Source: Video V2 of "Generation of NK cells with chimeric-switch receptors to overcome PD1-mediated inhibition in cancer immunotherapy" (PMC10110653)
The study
The authors give NK cells (the NK-92 line and primary cells) receptors that join the outer part of PD1 to activating signalling domains, and test how they respond to tumour cells with or without the ligand PD-L1.

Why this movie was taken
It belongs to a set of four 3D co-culture movies, apparently one per NK-92 line. By file order this is probably NK-92 expressing PD1 EcTM, a truncated PD1 without intracellular signalling domains, used as a control; the file does not confirm this. The target is a spheroid of 786-O renal carcinoma cells expressing tdTomato (red), whose loss is used to measure killing; probably PD-L1+ wild type, but PD-L1 knockout is not excluded. Grey is transmitted light; no NK-cell fluorescence is shown. Spheroids formed for 72 h before NK-92 cells were added. Single panel, IncuCyte S3; printed clock 0 to 2 days, 20 frames (methods state imaging every 4 h; the movie's interval is uncertain). Scale bar 1 mm; field 4.34 x 3.25 mm.

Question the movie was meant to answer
What happens to the red spheroid and the surrounding cells during 48 h of co-culture?

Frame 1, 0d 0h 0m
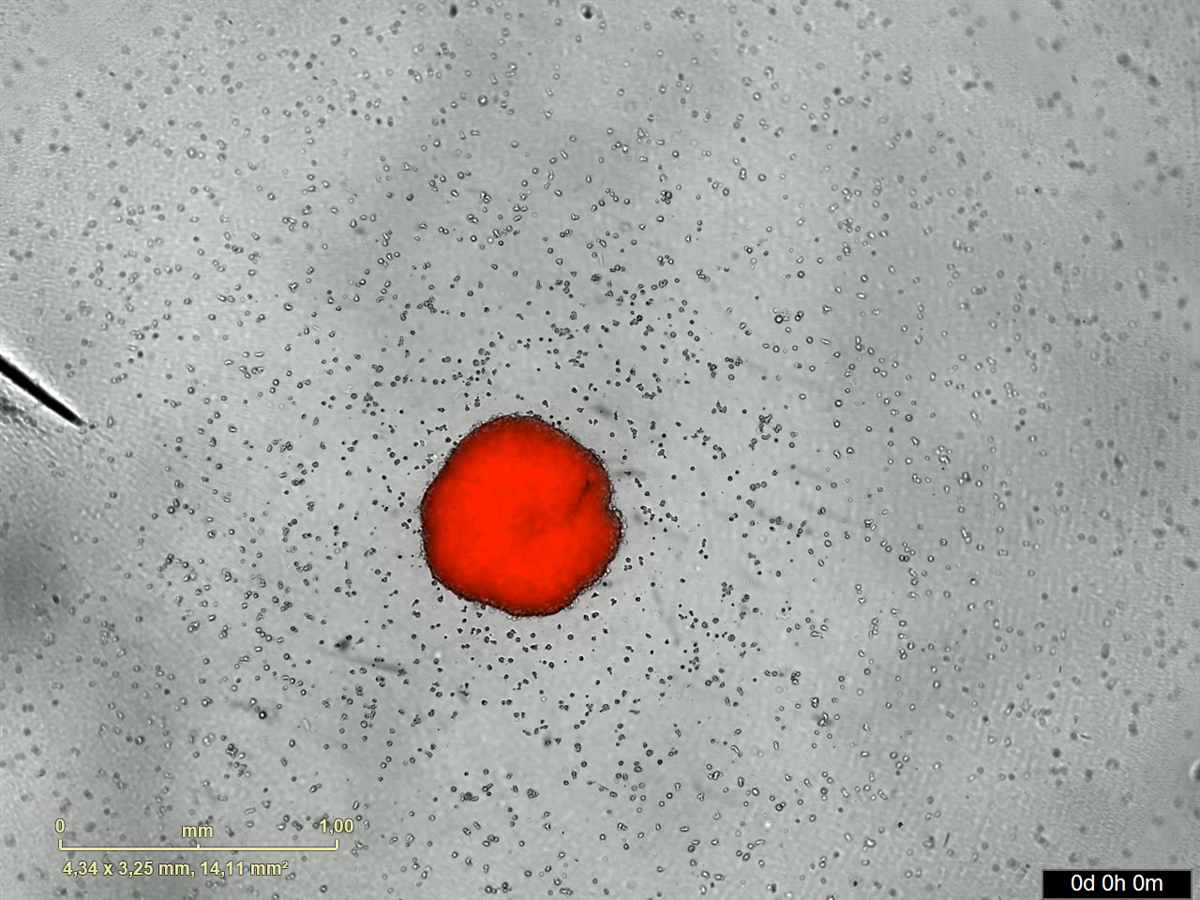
The renal carcinoma cells have bound to one another during three days of culture to form a single compact spheroid about 0.7 mm across, and the small round cells scattered singly or in little groups around it are most likely the newly added NK-92 cells, which carry no label here. The tumour cells make tdTomato, so the signal reports cells that still hold their cytoplasm; a cell whose membrane is breached should lose it, although loss can lag behind death.

NK-92 cells normally kill by touching a target, forming a synapse and releasing perforin and granzymes, and they also secrete cytokines such as interferon-gamma. If this is the EcTM line, its truncated PD1 can bind PD-L1 but passes on no signal of its own, so any killing would rest on the cells' native activating receptors. The movie asks how far that goes against a packed, three-dimensional target that must be attacked from its surface.

At the start the tumour appears intact: tdTomato fills it almost to a sharply bounded, slightly lobed rim, with no labelled fragments outside. The presumed NK cells are still dispersed, with no thick layer of them at the rim. The small rounded cells on that edge could be tumour cells or first NK contacts.

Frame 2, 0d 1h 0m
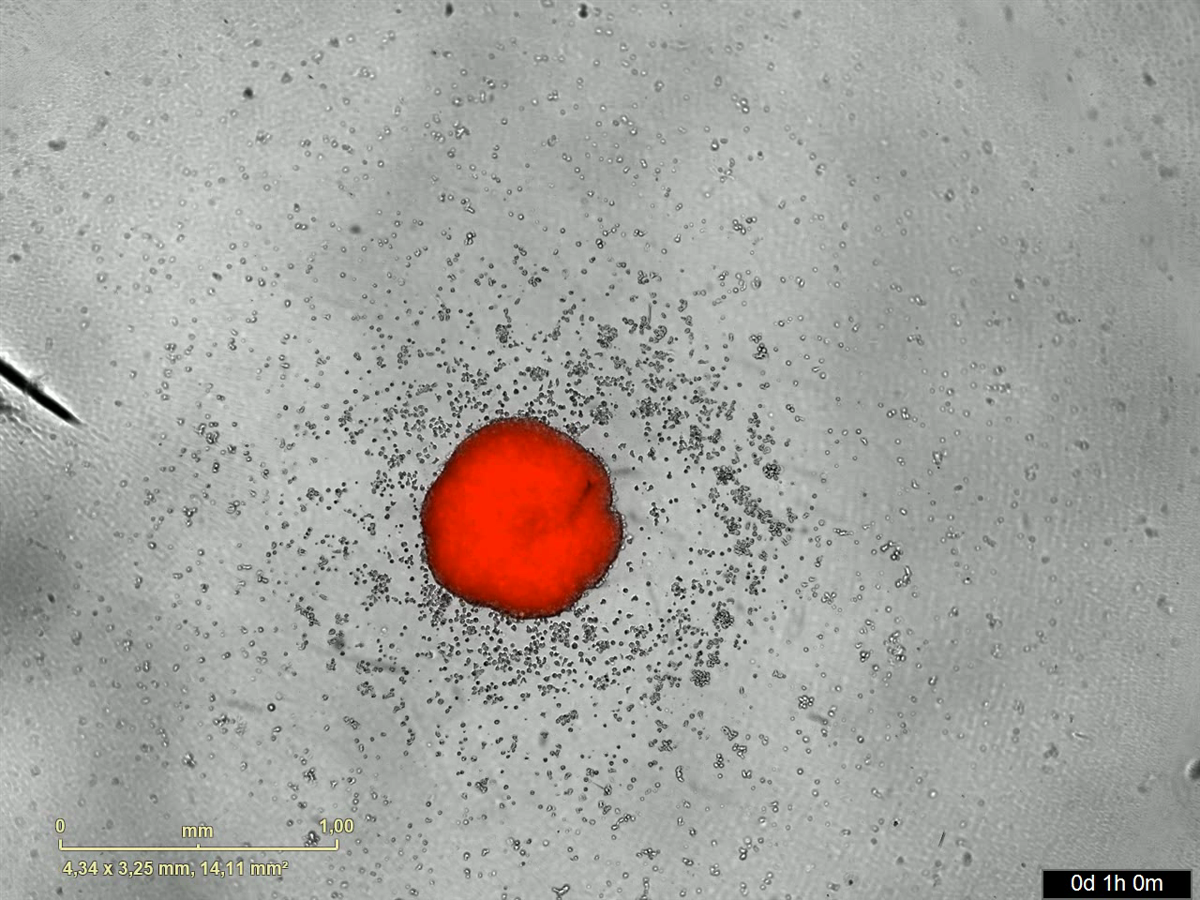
The presumed NK-92 cells are gathering around the tumour and sticking to each other, but they have not yet visibly damaged it. Within an hour they go from being evenly scattered to forming a crowded, uneven zone around the spheroid, where many singles and pairs have become clumps of roughly five to twenty cells. NK-92 cells are known to grow in such aggregates, held together by their own adhesion molecules, so clumping alone does not indicate activation.

Most of the gathering is probably passive, with cells settling and rolling toward the low point of a rounded well. The crowd surrounds the spheroid unevenly, leaving a sparse area beside its notched flank, which fits poorly with simple attraction to the tumour, although chemotaxis could contribute.

Some cells now touch the rim, mainly at its upper and lower edges. The spheroid keeps its outline, size and tdTomato, so no killing is detectable so far; synapse formation and granule release could be starting at these contacts without showing here.

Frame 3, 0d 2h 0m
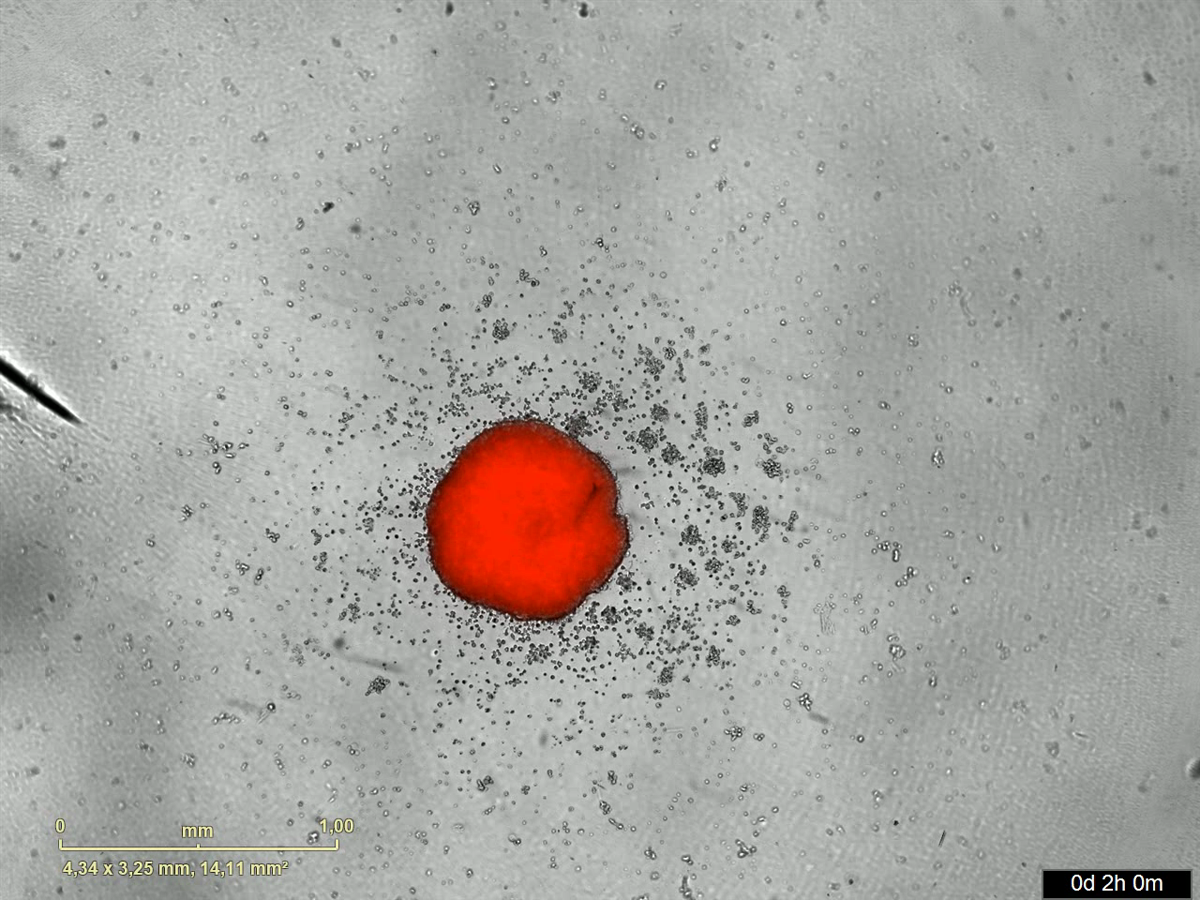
The presumed NK-92 cells are now consolidating, with neighbouring cells and small groups joining into fewer, tighter, rounder clumps, the largest perhaps 20 to 40 cells. This is clearest beyond the spheroid's notched side, where the loose chains of an hour ago have become compact balls with emptied space between them. Such rounding is what cells do when they crawl over one another and maximise their mutual contacts, so adhesion between NK cells, rather than settling alone, is probably now shaping the crowd.

More single cells are reaching the tumour, especially on the flank opposite the notch, and a few clumps now sit at or beside the rim. Cells held inside clumps may be slower to meet a target.

The spheroid has shifted by roughly 25 µm toward its notched side without changing shape, so it is probably only loosely attached and was carried passively. Its outline and tdTomato are otherwise unchanged, so these early contacts have not yet caused measurable tumour loss.

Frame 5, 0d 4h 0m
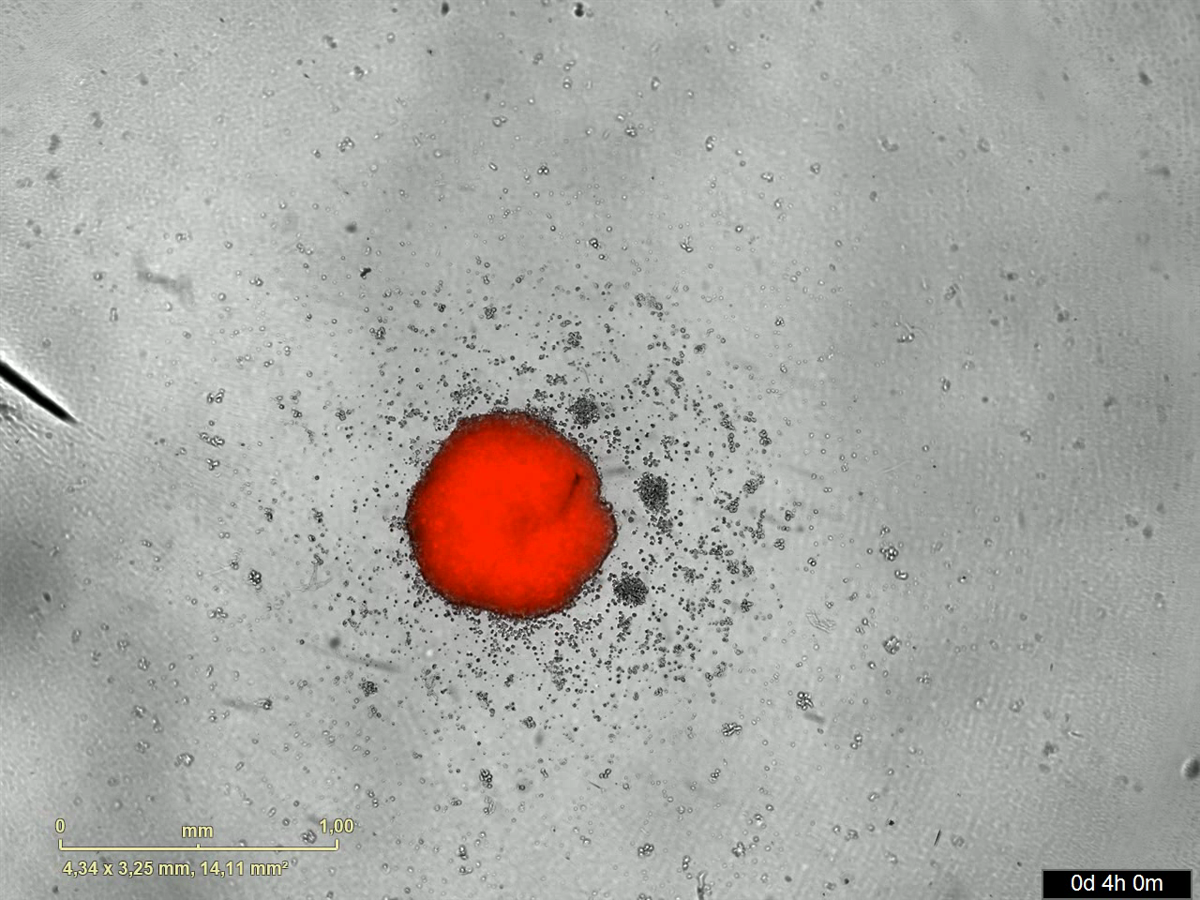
The presumed NK-92 cells are sorting into fewer, much larger aggregates. The dozen or so medium clumps, still separate at 3 h, have given way by 4 h to three dense balls roughly 100 µm across along the spheroid's notched side. Clumps probably roll inward along the well floor and fuse where they meet, though hourly sampling cannot track each one. Many singles and small groups remain farther out, so some clumps may also have broken up.

Other cells are collecting at the tumour surface, especially its upper edge, where a speckled fringe of mostly unlabelled cells now overlies a dimmer margin. That dimming may be NK cells covering the tumour rather than tumour loss.

The spheroid has drifted back about 45 µm relative to the well, away from its notch, consistent with loose attachment. Its labelled area is also about 5% larger than at 2 h, with a widening of 2–3% along both axes and a shallower notch. That is probably too quick for growth alone, so it has probably flattened, loosened or turned slightly. Total tdTomato signal rises by about 4%, so there is no sign yet of tumour loss.

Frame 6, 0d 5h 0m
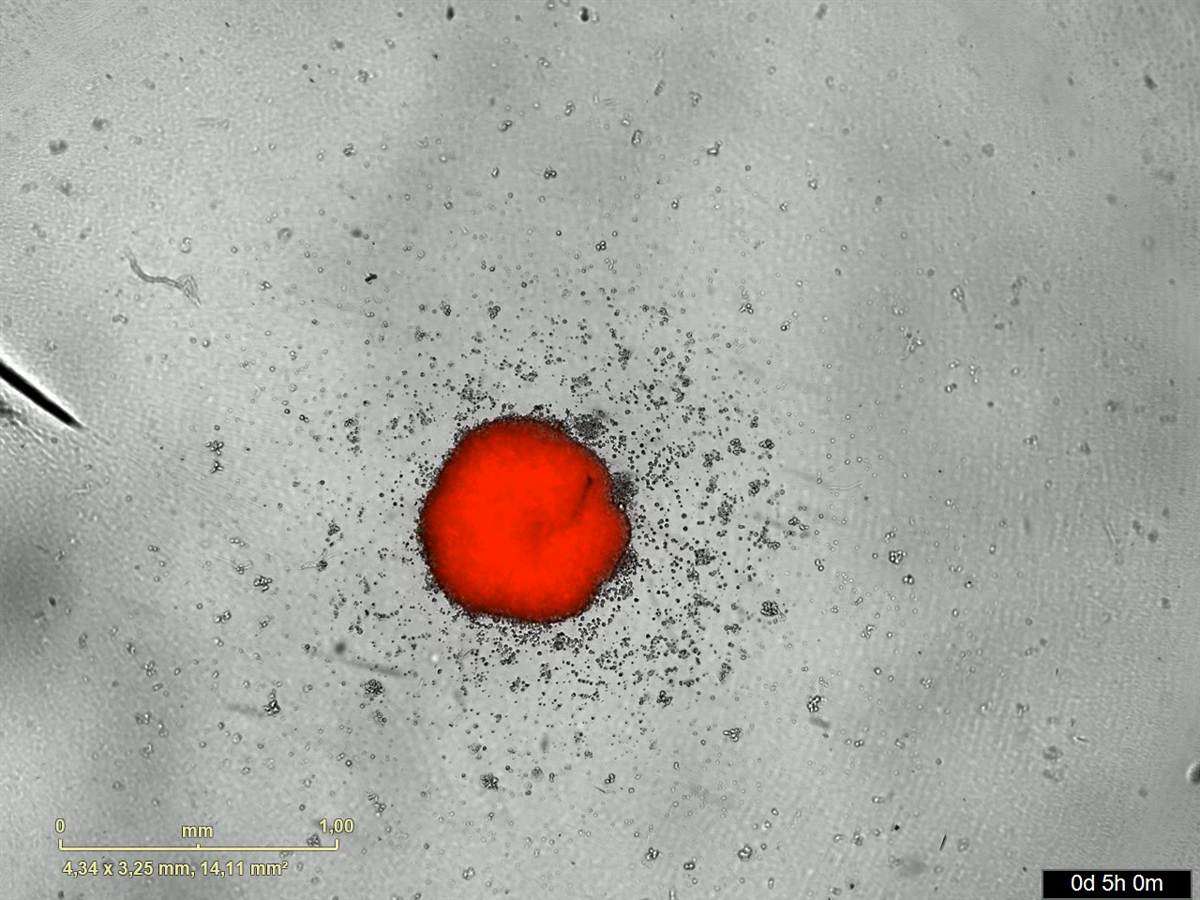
The largest clumps of presumed NK-92 cells have now docked on the tumour, bringing many potential killers to its surface at once. Two of the three dense balls seen at 4 h now press against the notched side, the middle one having crossed roughly 130 µm to sit in the notch. The lowest ball is no longer separate; a smaller, irregular mass at the adjacent rim is probably what remains of it, partly hidden by the spheroid or spreading along it. The balls probably rolled down the well floor and then held by adhesion to tumour cells, though hourly frames cannot exclude active crawling.

Single cells also thicken the fringe around most of the rim, and particles finer than the cells added at the start are becoming more common among them. The spheroid keeps its size and tdTomato, so contact has increased without detectable killing, and only cells on a clump's face can form synapses.

The tumour itself moved only about 30 µm relative to the well, so the middle ball closed most of the gap.

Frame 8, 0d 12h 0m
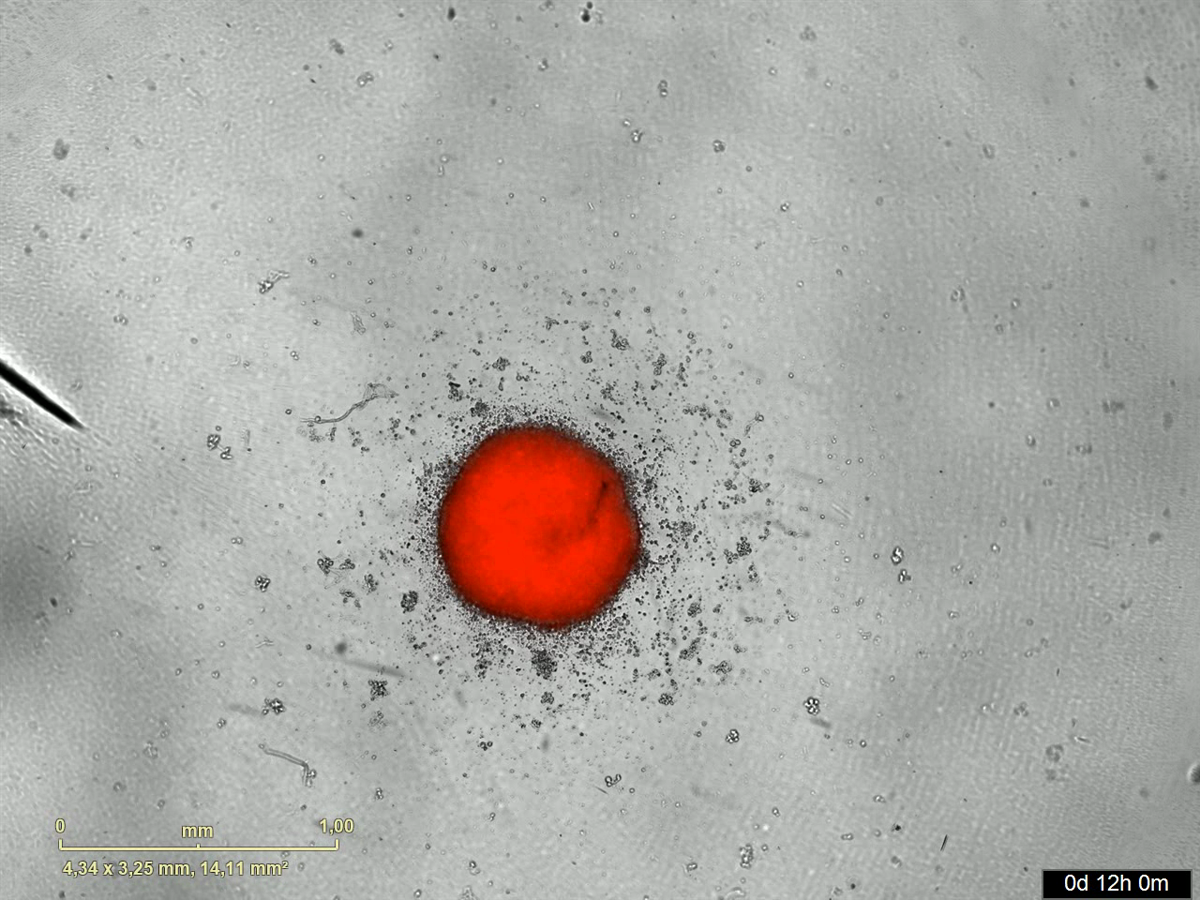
The presumed NK-92 cells now surround the tumour with a nearly continuous cuff, and fine material that could include killing debris has become abundant among them. The balls docked on the notched side were already flattening along the rim by 6 h and are no longer distinct by 12 h, so their cells have probably spread over the tumour surface or dispersed, which would free more of them to form synapses.

The cuff extends roughly 100 µm outward in places and holds many particles finer than intact cells. Fine particles near the rim were already building up over the first hours, and their number more than doubles between 5 and 12 h. They may be apoptotic bodies from dying tumour or NK cells. They carry no visible tdTomato, as expected if breached tumour cells have lost it, but their origin cannot be settled here.

The spheroid is rounder, with a shallower notch. Its labelled area and signal peaked at 6 h and have since fallen by about 3–4%, which undoes only part of the early swelling: it is still about 4% larger in area than at the start. Compaction or slight turning could explain this as well as peripheral loss. The labelled mass stays continuous and bright, so any killing is superficial so far.

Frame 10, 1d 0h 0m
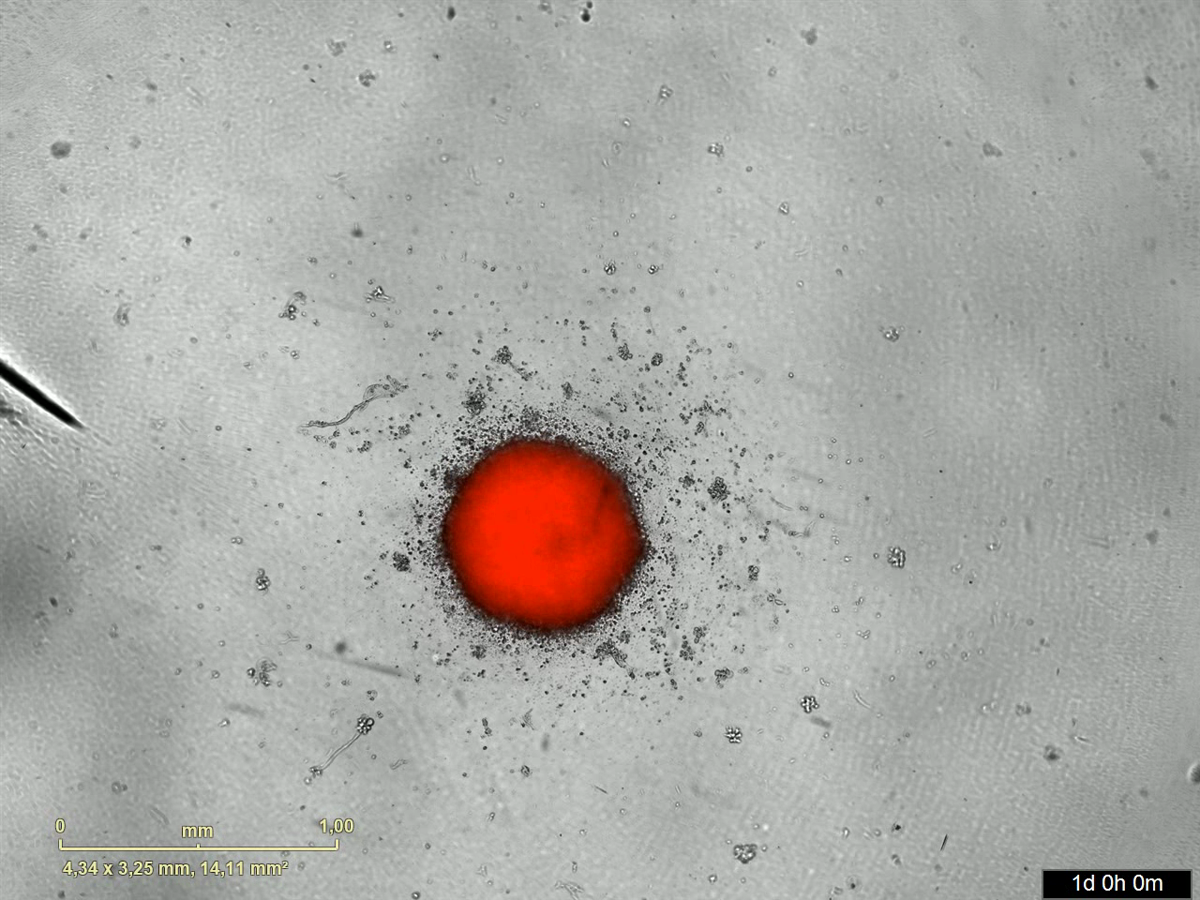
The tumour loses labelled material from its outer layer between 12 and 24 h, while presumed NK-92 cells keep feeding into the cuff around it. Clumps still arrive: a dense one just below the tumour had moved against the rim by 18 h and was no longer distinct at 24 h, so its cells probably spread into the cuff, as the earlier docked clumps seem to have done.

The labelled mass shrinks along both axes, by about 8% from upper to lower edge and 4–5% across, in similar steps before and after 18 h. The upper edge draws in most, by about 50 µm. Labelled area falls by about 10% and total tdTomato signal by about 13%, and the margin dims on every side while the core stays bright. Loss of outer tumour cells to NK attack fits, but compaction, and shading by cells lying over the rim, could contribute.

The interior remains continuous, with no holes or labelled fragments shed, although a near-saturated display could hide modest dimming there. If this is EcTM, that fits weak killing through native receptors alone, limited to whatever tumour cells the NK cells can touch.

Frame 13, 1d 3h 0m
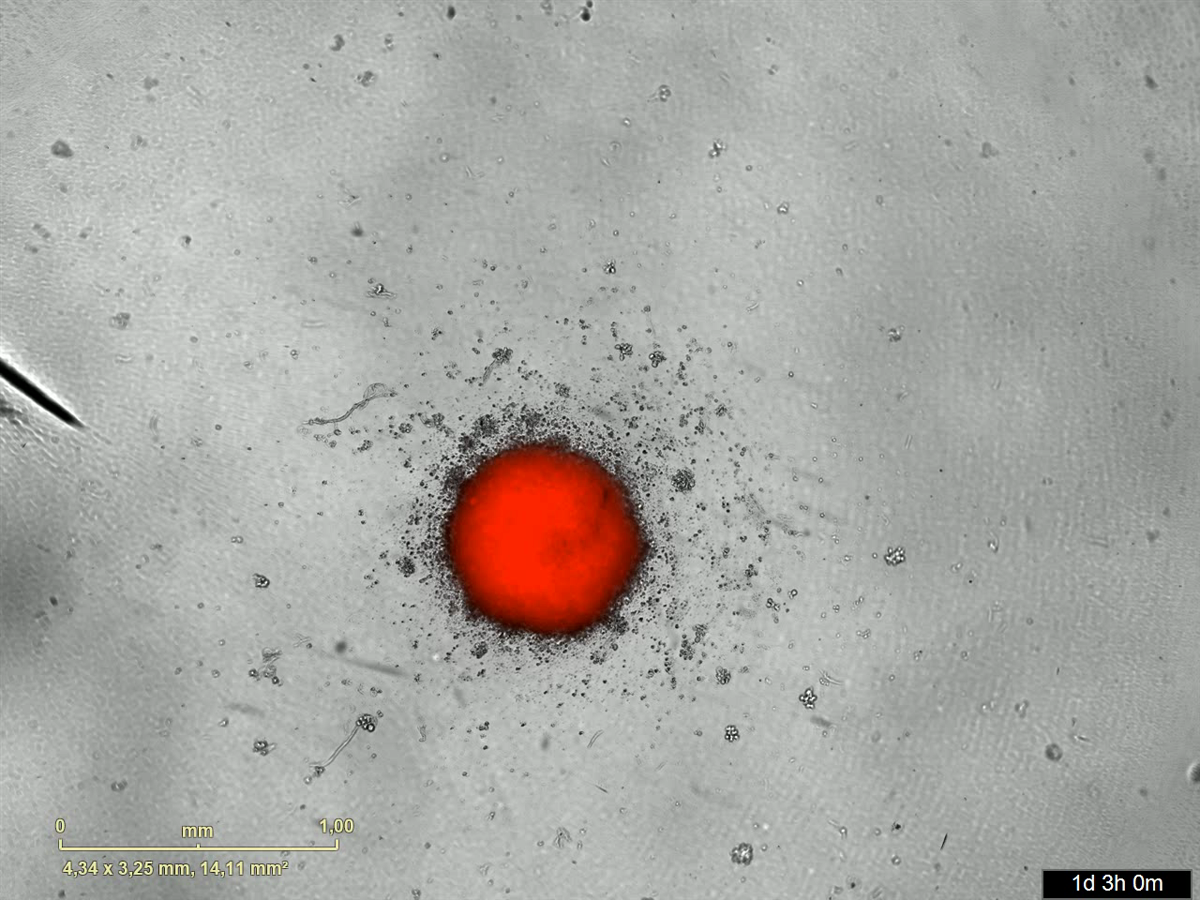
The presumed NK-92 clumps are still travelling inward to join the cuff, and they now look self-propelled. The clump beyond the flank opposite the tether-like strands nears the tumour by about 125 µm over three hours, though it remains clear of the rim. Another above the tumour moves about 85 µm into the cuff's outer edge, while one below reaches the rim. A clump farther out apparently covers several hundred micrometres, though hourly frames leave its identity uncertain.

A clump near the left flank barely moves, and one above stays put while its thin tail points a new way each hour. My early emphasis on passive settling therefore probably does not hold at this stage: crawling cells likely pull the clumps along, perhaps guided by tumour or NK chemokines, although rolling still contributes.

The tdTomato-bearing tumour stays continuous, its 1–2% shrinkage within measurement error. New arrivals have not visibly accelerated killing, perhaps because the surface is already crowded or the NK cells are weakly activated.

